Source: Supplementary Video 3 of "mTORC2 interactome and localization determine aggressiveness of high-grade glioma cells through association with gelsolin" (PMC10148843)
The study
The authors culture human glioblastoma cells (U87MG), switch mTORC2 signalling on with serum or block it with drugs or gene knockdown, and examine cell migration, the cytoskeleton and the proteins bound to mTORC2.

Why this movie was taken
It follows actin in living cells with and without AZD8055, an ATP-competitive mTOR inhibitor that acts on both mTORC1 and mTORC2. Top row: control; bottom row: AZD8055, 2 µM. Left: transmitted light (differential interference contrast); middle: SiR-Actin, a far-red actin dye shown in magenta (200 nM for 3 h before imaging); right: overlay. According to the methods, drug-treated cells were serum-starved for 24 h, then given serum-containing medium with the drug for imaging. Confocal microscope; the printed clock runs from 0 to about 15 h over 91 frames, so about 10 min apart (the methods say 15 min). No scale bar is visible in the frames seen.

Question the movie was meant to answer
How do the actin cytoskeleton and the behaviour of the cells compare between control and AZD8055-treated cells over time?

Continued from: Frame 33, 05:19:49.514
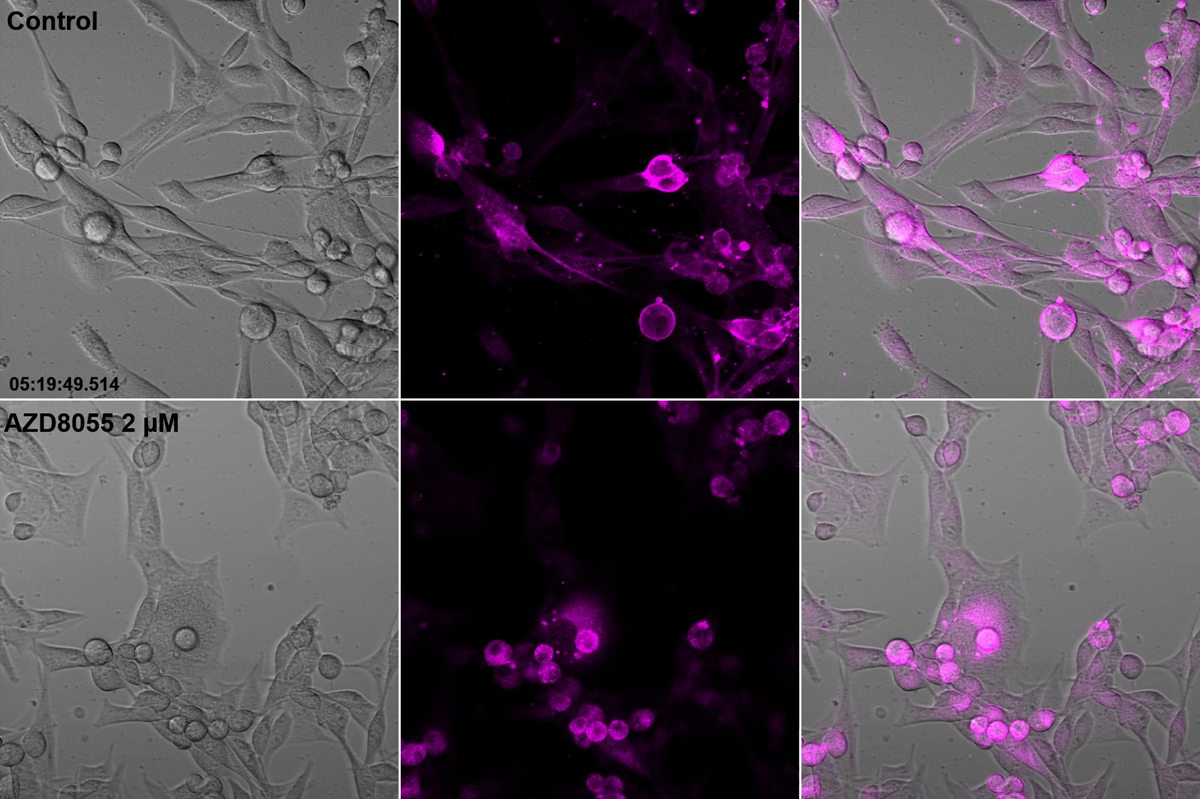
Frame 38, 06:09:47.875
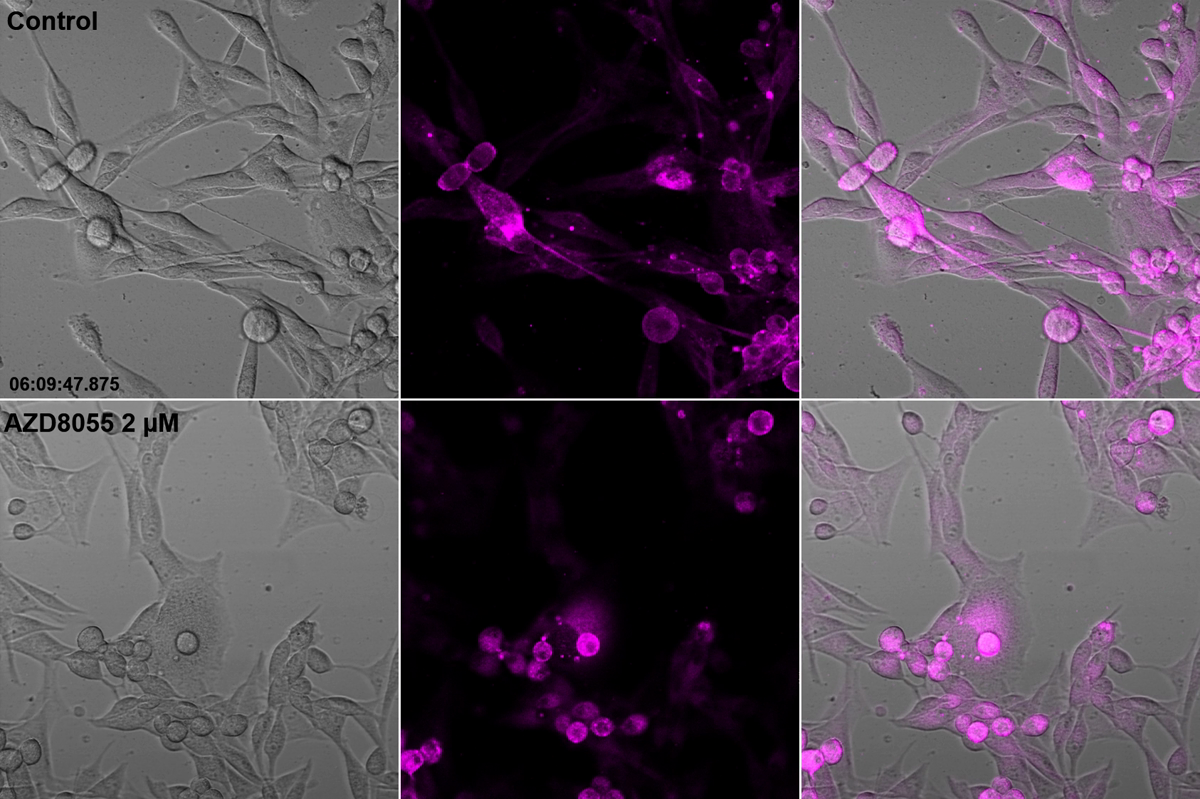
The old control daughters finally begin to respread, almost four hours after dividing. They keep strong F-actin at their rims and contact until 05:59, then by 06:09 the signal dims, one rim breaks up and the pair flattens, as expected if cortical tension relaxes while adhesions re-form. To their left, two small round cells stretch into thin-rimmed ovals from 05:49 onward, probably early respreading; they may be daughters of the left sphere. The long cell beneath them concentrates F-actin where its body meets its tail, possibly a contractile rear. The lower-strand sphere absorbs its bleb but has not divided about 160 min after rounding, which makes ordinary mitosis unlikely.

Under AZD8055, spreading continues slowly: a round cell in the right chain becomes pear-shaped, and its neighbour's cortical ring fades as it flattens. In the upper-right group, the two daughters part ways. The dimmer one flattens into a polygon by about 05:59–06:09, within an hour of cleavage, while the other stays round with a bright cortex. The lumpy, actin-poor body touching it is the cell that turned dark and granular early on, so it is no evidence that the division failed. The giant cell stays put.

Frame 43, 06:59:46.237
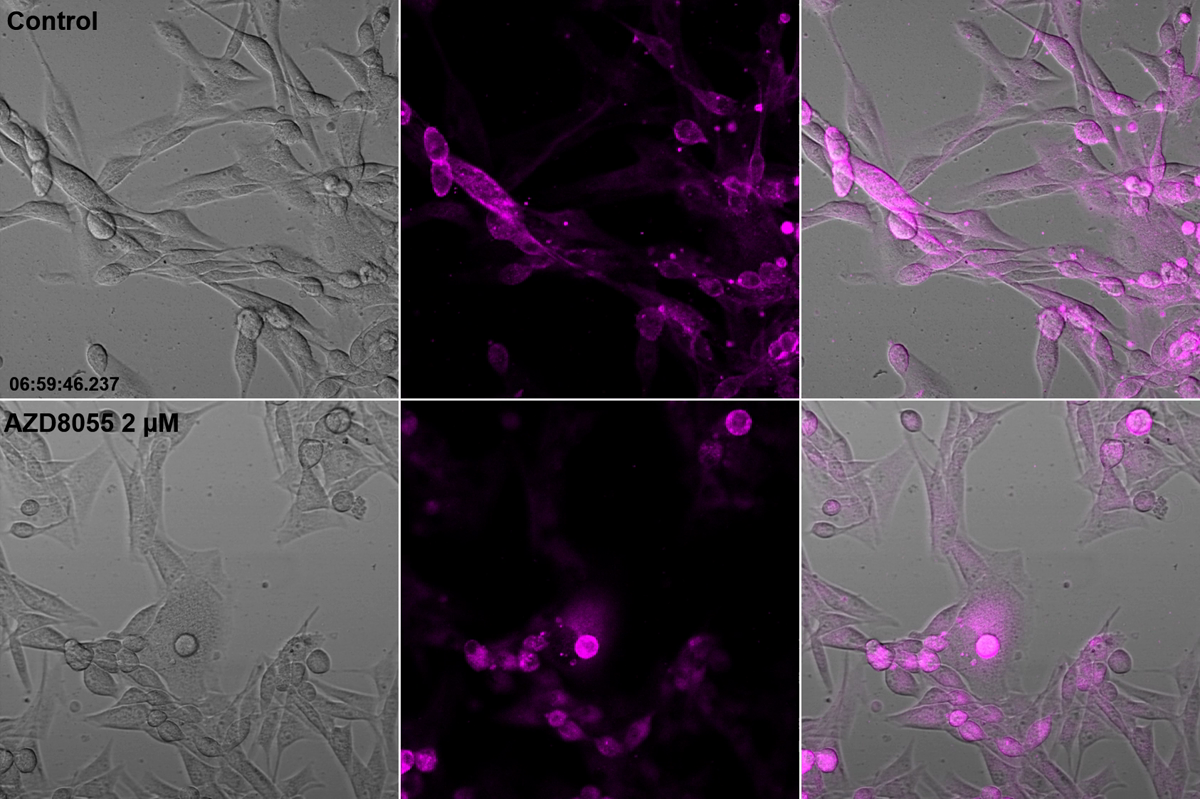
The control's lower-strand sphere finally leaves its rounded state. It is whole at 06:29, violently blebbed at 06:39, and by 06:49 two smaller, smoother bodies stand in its place, with a dimmer cortex. That resembles the left sphere's exit, so my doubt about mitosis now looks wrong: a division delayed about three hours is likely, though a failed or unequal one is possible. Death is less likely, because the blebs are reabsorbed. At the left, the probable daughters swing from side by side to end to end and lengthen along the strand, perhaps guided by their neighbours. The long cell beneath loses its dense F-actin patch by about 06:49 and extends with actin along its edges, as if local contraction relaxed. Another cell above centre gains a rounded cortex.

Under AZD8055, the lower clump's round cells flatten after 06:29 and their cortical rings fade, so spreading is delayed rather than blocked. The giant cell and the actin-bright sphere over it hardly change. In the upper-right group, the remaining round daughter dims and becomes oval by 06:59, beginning to flatten beside the unchanged dead remnant.

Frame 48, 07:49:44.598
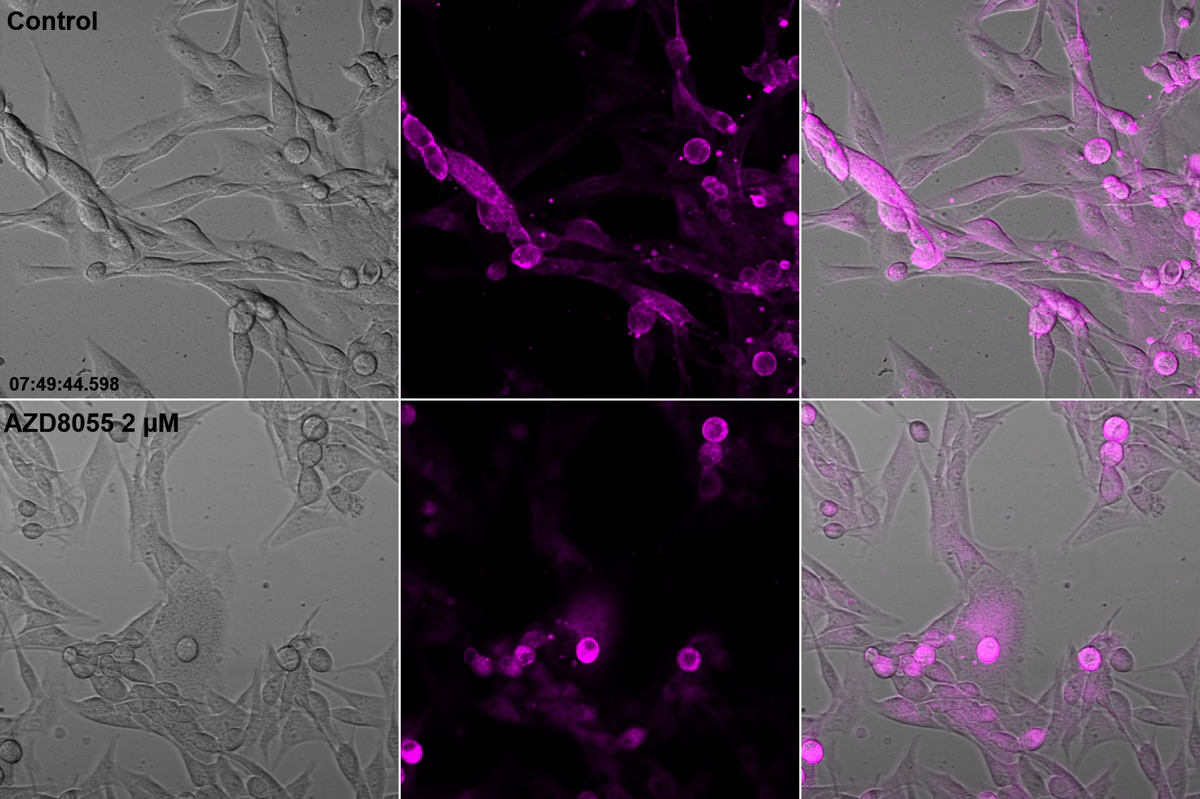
In the control, three more cells round up while another re-adheres. The cell above centre becomes a sphere with an even F-actin cortex by 07:09 and is still whole 40 min later, as mitotic cells here have been, and a second sphere separates from the lower-right cluster. The small cell at the left end of the lower strand also rounds but keeps a thin process, perhaps a retraction fibre. At the lower left, a compact tailed cell gives way within 20 min to a broad, pointed sheet, probably the same cell regaining adhesion. Near the upper right, a long thin process disappears after 07:39, just as the cells above become crumpled and actin-rich; release of a tensed tether could explain both.

Under AZD8055, rounding continues: one cell in the right-hand group acquires an F-actin ring by about 07:19, and another beneath the large upper-right sphere is round. Neither divides, so mitosis and detachment both remain possible. The last round daughter in the upper-right group flattens by about 07:29, more than two hours after cleavage, so sisters can re-adhere at very different times under the drug as well. The lower clump keeps flattening as its rings fade; the giant cell stays put.

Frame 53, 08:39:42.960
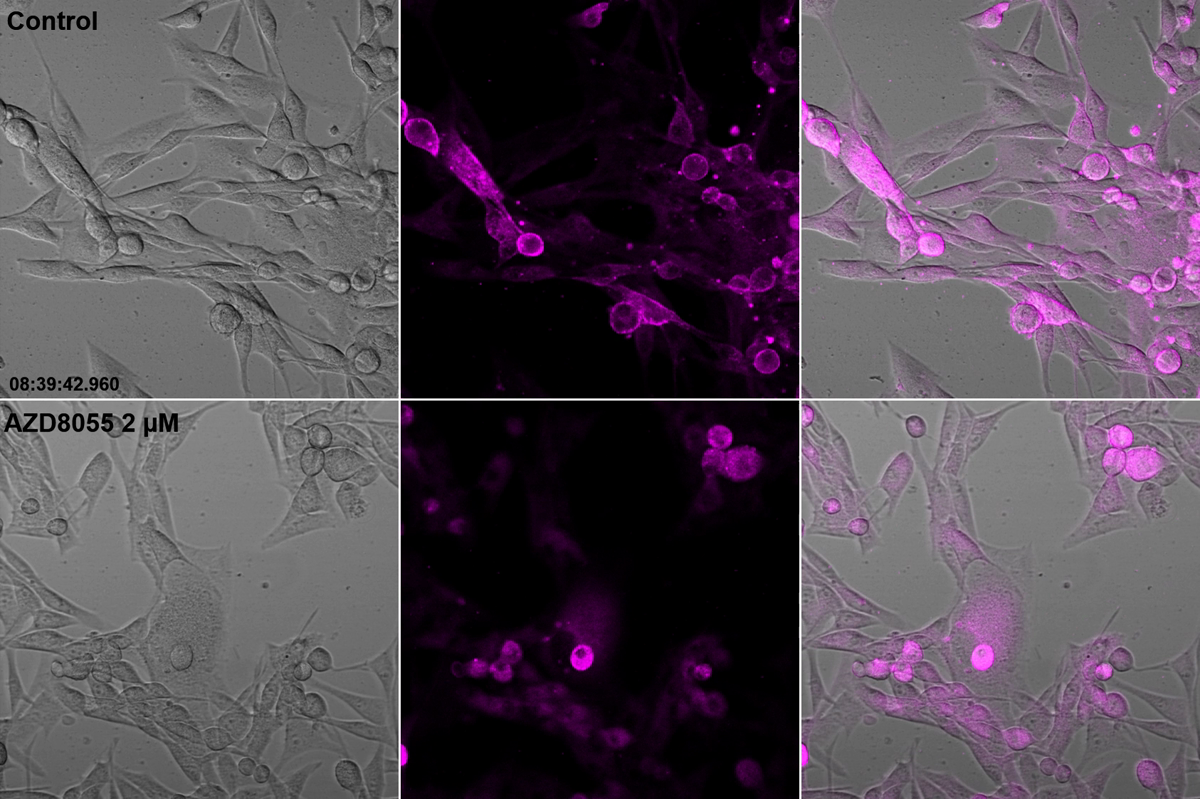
Control cells are moving in both directions between the adherent and rounded states. At the lower end of the left strand, a lumpy cell becomes a sphere with a strong F-actin cortex by about 08:09 and is still whole at 08:39. A large cell in the lower cluster rounds by 08:29, though its surface stays rough. Mitotic entry is plausible for both, as is detachment. The sphere above centre is still undivided about 90 min after rounding. The small tethered cell rapidly gives way to a spindle along the lower strand, so that rounding was probably transient. In the crumpled upper-right group, one cell pushes out a new long process by 08:19–08:29 and becomes a tapered spindle again, so its collapse was reversible contraction.

Under AZD8055, the right-hand cell with the F-actin ring is single at 07:49 and two smooth, touching bodies at 07:59, about 40 min after rounding, so it probably divided. Beside the upper-right spheres, a spread neighbour contracts into a large, actin-rich oval by 08:29, probably as it releases its adhesions. The inhibited cells therefore still contract vigorously, while the giant cell stays put.

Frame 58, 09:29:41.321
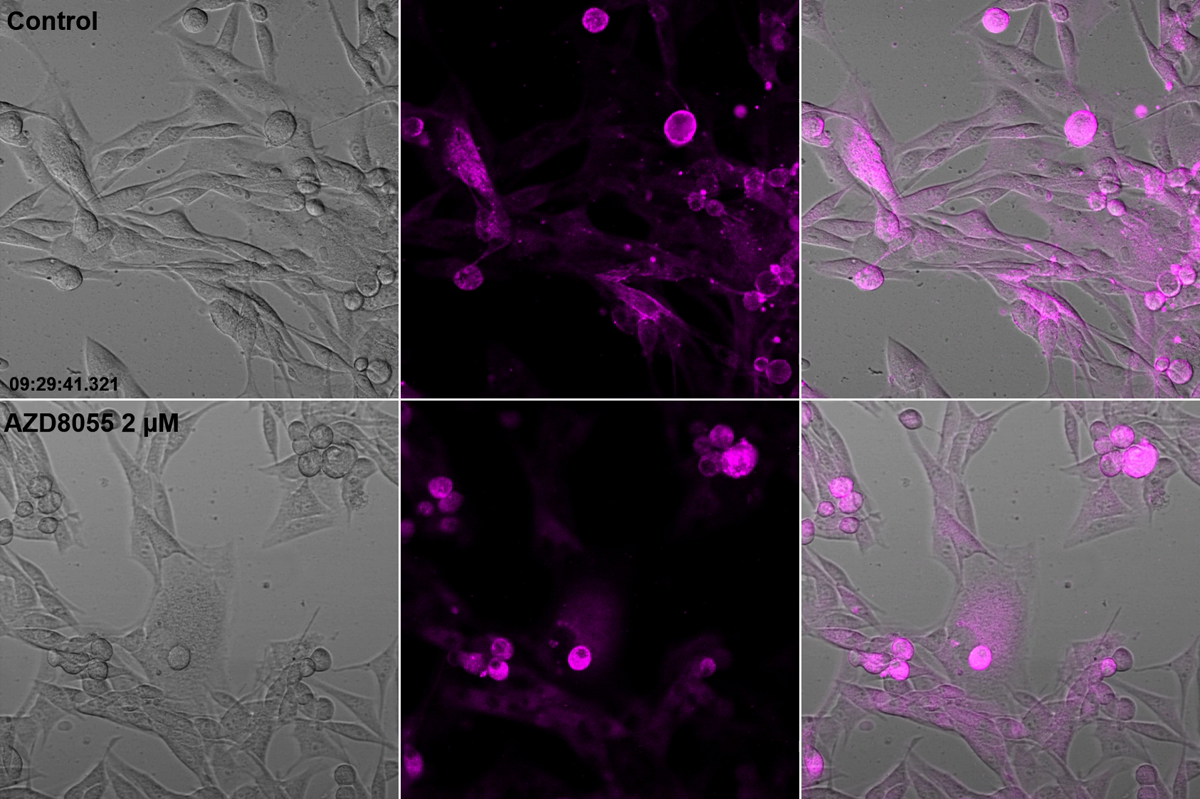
Cells in both conditions complete rounding cycles, and two AZD8055-treated cells divide within 10 min of each other. In the upper-left drug group, a spindle cell rounds by 08:59 and gains F-actin; by 09:29 the single sphere is gone and two equal daughters lie there beside two older small cells, roughly 30 min after full rounding. In the upper-right group, a cell that rounded by about 08:59 is two small touching cells by 09:19. mTOR inhibition evidently need not block mitotic contractility or delay cleavage. The upper-right oval rounds fully, its cortical actin becoming patchy, while the giant cell stays put.

In the control, the left-strand sphere blebs at 08:49, smooths by 09:09 and then merges into the strand, by respreading or perhaps mitotic exit. The sphere above centre breaks into blebs at 08:59 and yields two smooth bodies by 09:19, probably dividing about 110 min after rounding. A teardrop neighbour becomes a large sphere with a dense F-actin cortex, still whole after 40 min, and an upper cell also rounds. The lower-strand spindle rounds again on a thin tether, while the rough lower-cluster cell loses its ring and flattens, favouring transient rounding over mitosis there.

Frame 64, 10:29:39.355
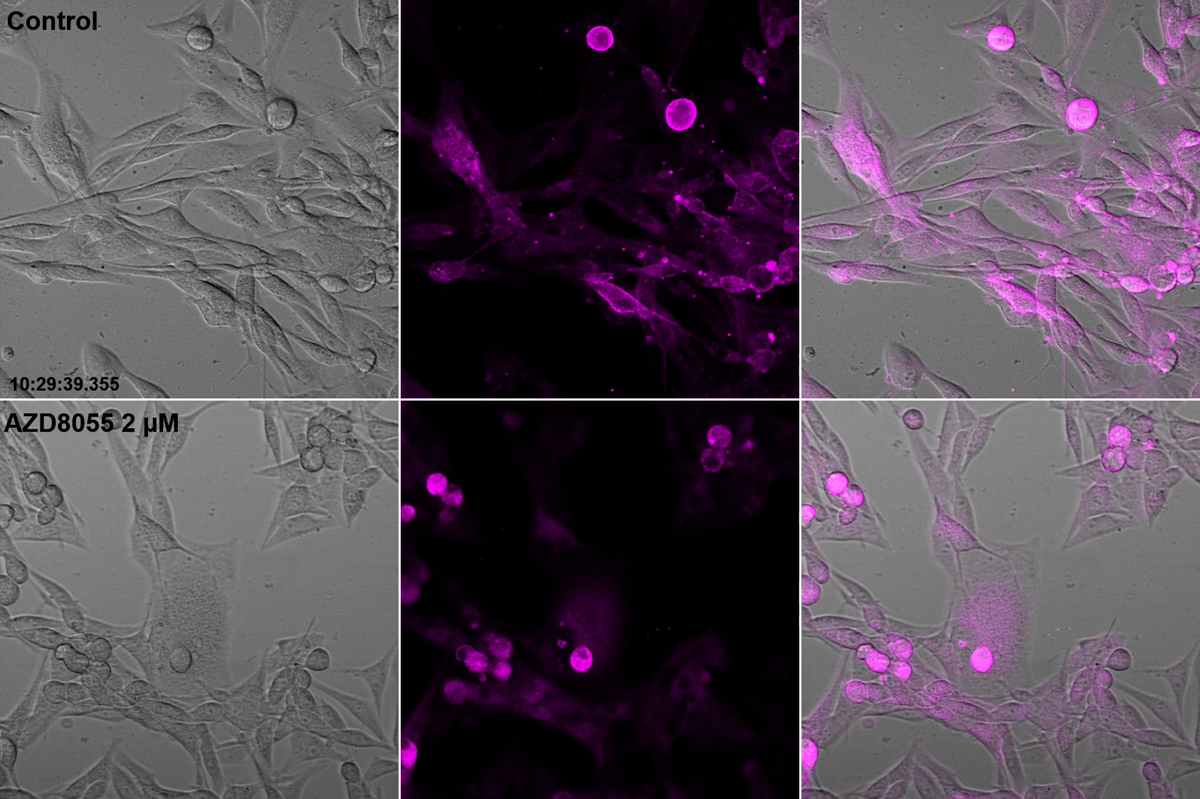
Control cells that had finished rounding now re-adhere. The tethered cell of the lower strand stays round until 09:49, then becomes a teardrop with F-actin along one side and is a tapered spindle by 10:29. The small round cells right of centre, some of them recent daughters, become angular from about 09:59 and extend into the surrounding strands. Their respreading is much faster than the old daughter pair's, so four hours was not typical. Two spheres above them stay whole with even cortical F-actin, the larger about 100 min after rounding, so a slow mitosis remains possible.

Under AZD8055, the large upper-right sphere divides. Still single at 09:29, it is lobed at 09:39, about 40 min after full rounding, and by 09:49 two smooth, equal cells sit side by side with a bright F-actin patch where they meet, possibly left by the contractile ring. That patch shrinks as both daughters flatten by about 10:29, less than an hour after cleavage, so re-adhesion can also be quick under the drug. The upper-left daughters remain round an hour after their division, and another rounded cell appears beside the lower-left clump. The giant cell stays put.

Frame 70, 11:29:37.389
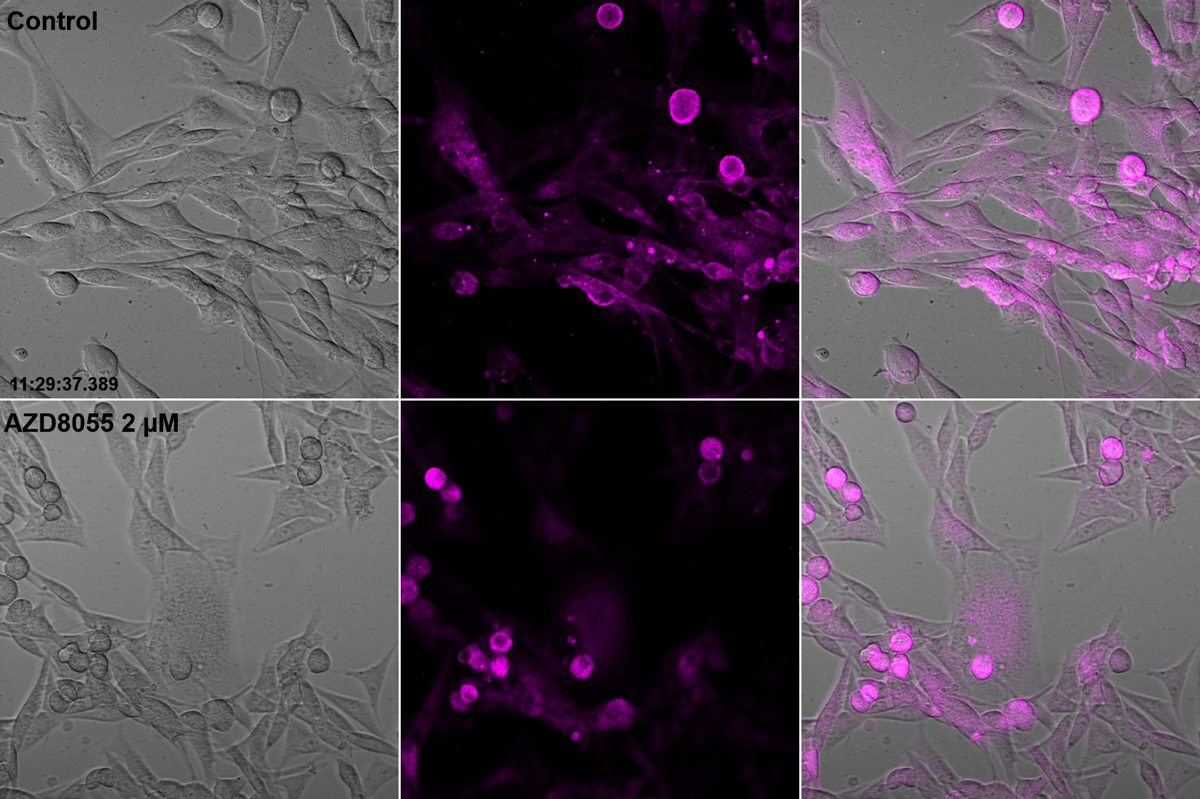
Rounding continues in both conditions, and one AZD8055-treated cell divides. In the lower-left drug clump, a round cell gains strong F-actin by about 10:49, is still a single sphere at 11:09, and by 11:19 is two small touching bodies, which remain a smooth pair. That timing resembles the quicker control divisions and strengthens the case that mitotic actomyosin still works without mTOR activity, although cleavage falls between frames. A clump-mate acquires a cortical ring by about 11:09, and a large cell beside the giant cell's base rounds by 11:29, so new rounding continues after many hours in the drug.

In the control, a cell right of centre shortens from an elongated form at 10:59 to a teardrop, then a sphere by 11:29 as F-actin builds at its cortex, probably entering mitosis. At the left edge, an actin-rich round cell moves inward along the lower strand within 20 min, perhaps hauled by a contracting process; its cortex then turns dimmer and patchy. The larger upper sphere remains undivided about 160 min after rounding, which suggests delay or arrest.

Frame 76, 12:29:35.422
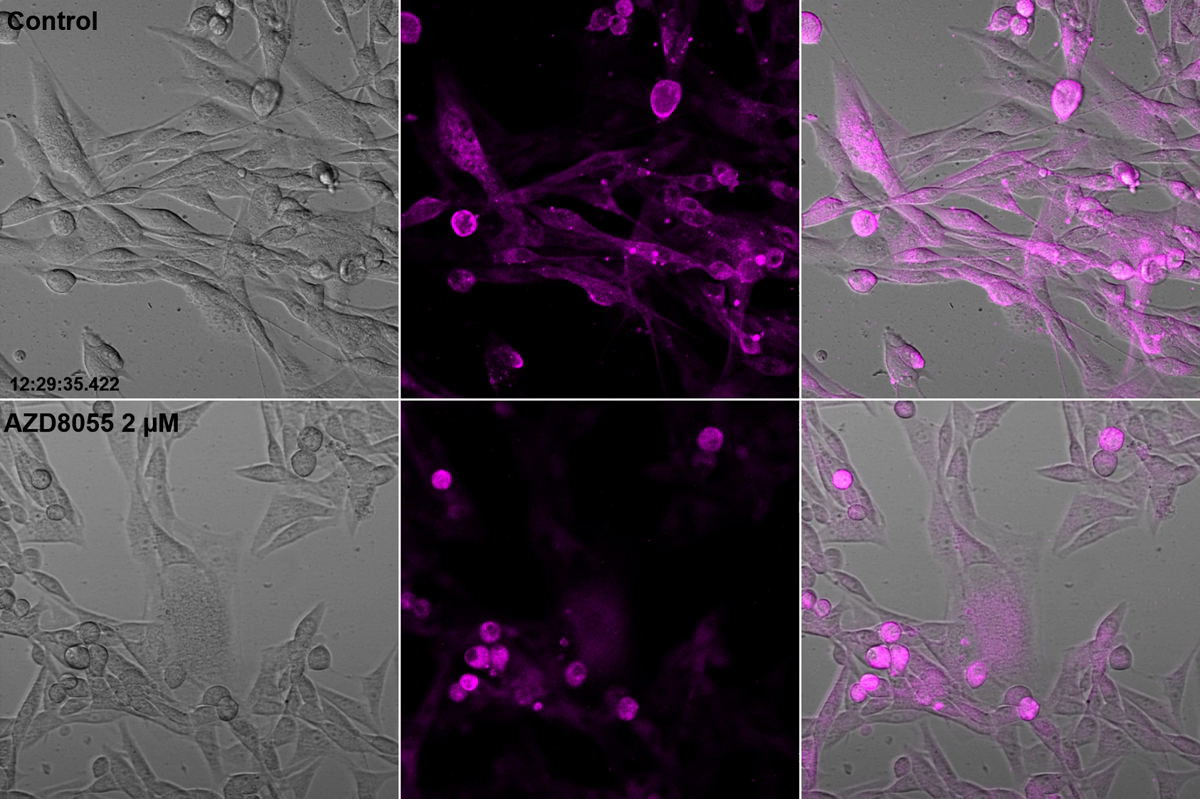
Control cells leave and enter the rounded state quickly. The topmost sphere breaks into blebs at 11:39 and has resolved into smooth round bodies by 11:49, probably a division more than two hours after rounding. The cell right of centre stays spherical until 11:49, then at 11:59 its even F-actin cortex breaks into dim lobes. The timing suits mitotic exit about 30 min after rounding, but small, knobbly bodies remain, so blebbing death is possible. In the left strand, a faint spindle becomes a bright lemon shape by 11:59 and a sphere by 12:09 as F-actin builds at its cortex, probably mitotic entry. The larger upper sphere tapers yet remains undivided about 220 min after rounding, strengthening delay or arrest. At the lower left, a second cell draws up against the isolated one from about 12:09 and carries an F-actin cap at one end at 12:29, perhaps its contracting rear.

Under AZD8055, the large cell near the giant cell's base stays round until 12:09, blebs at 12:19 and is two smooth, overlapping cells by 12:29, so it too probably divides, with the same blebbing at exit as some controls. One upper-left small round cell is no longer distinct, perhaps flattened; the giant cell stays put.

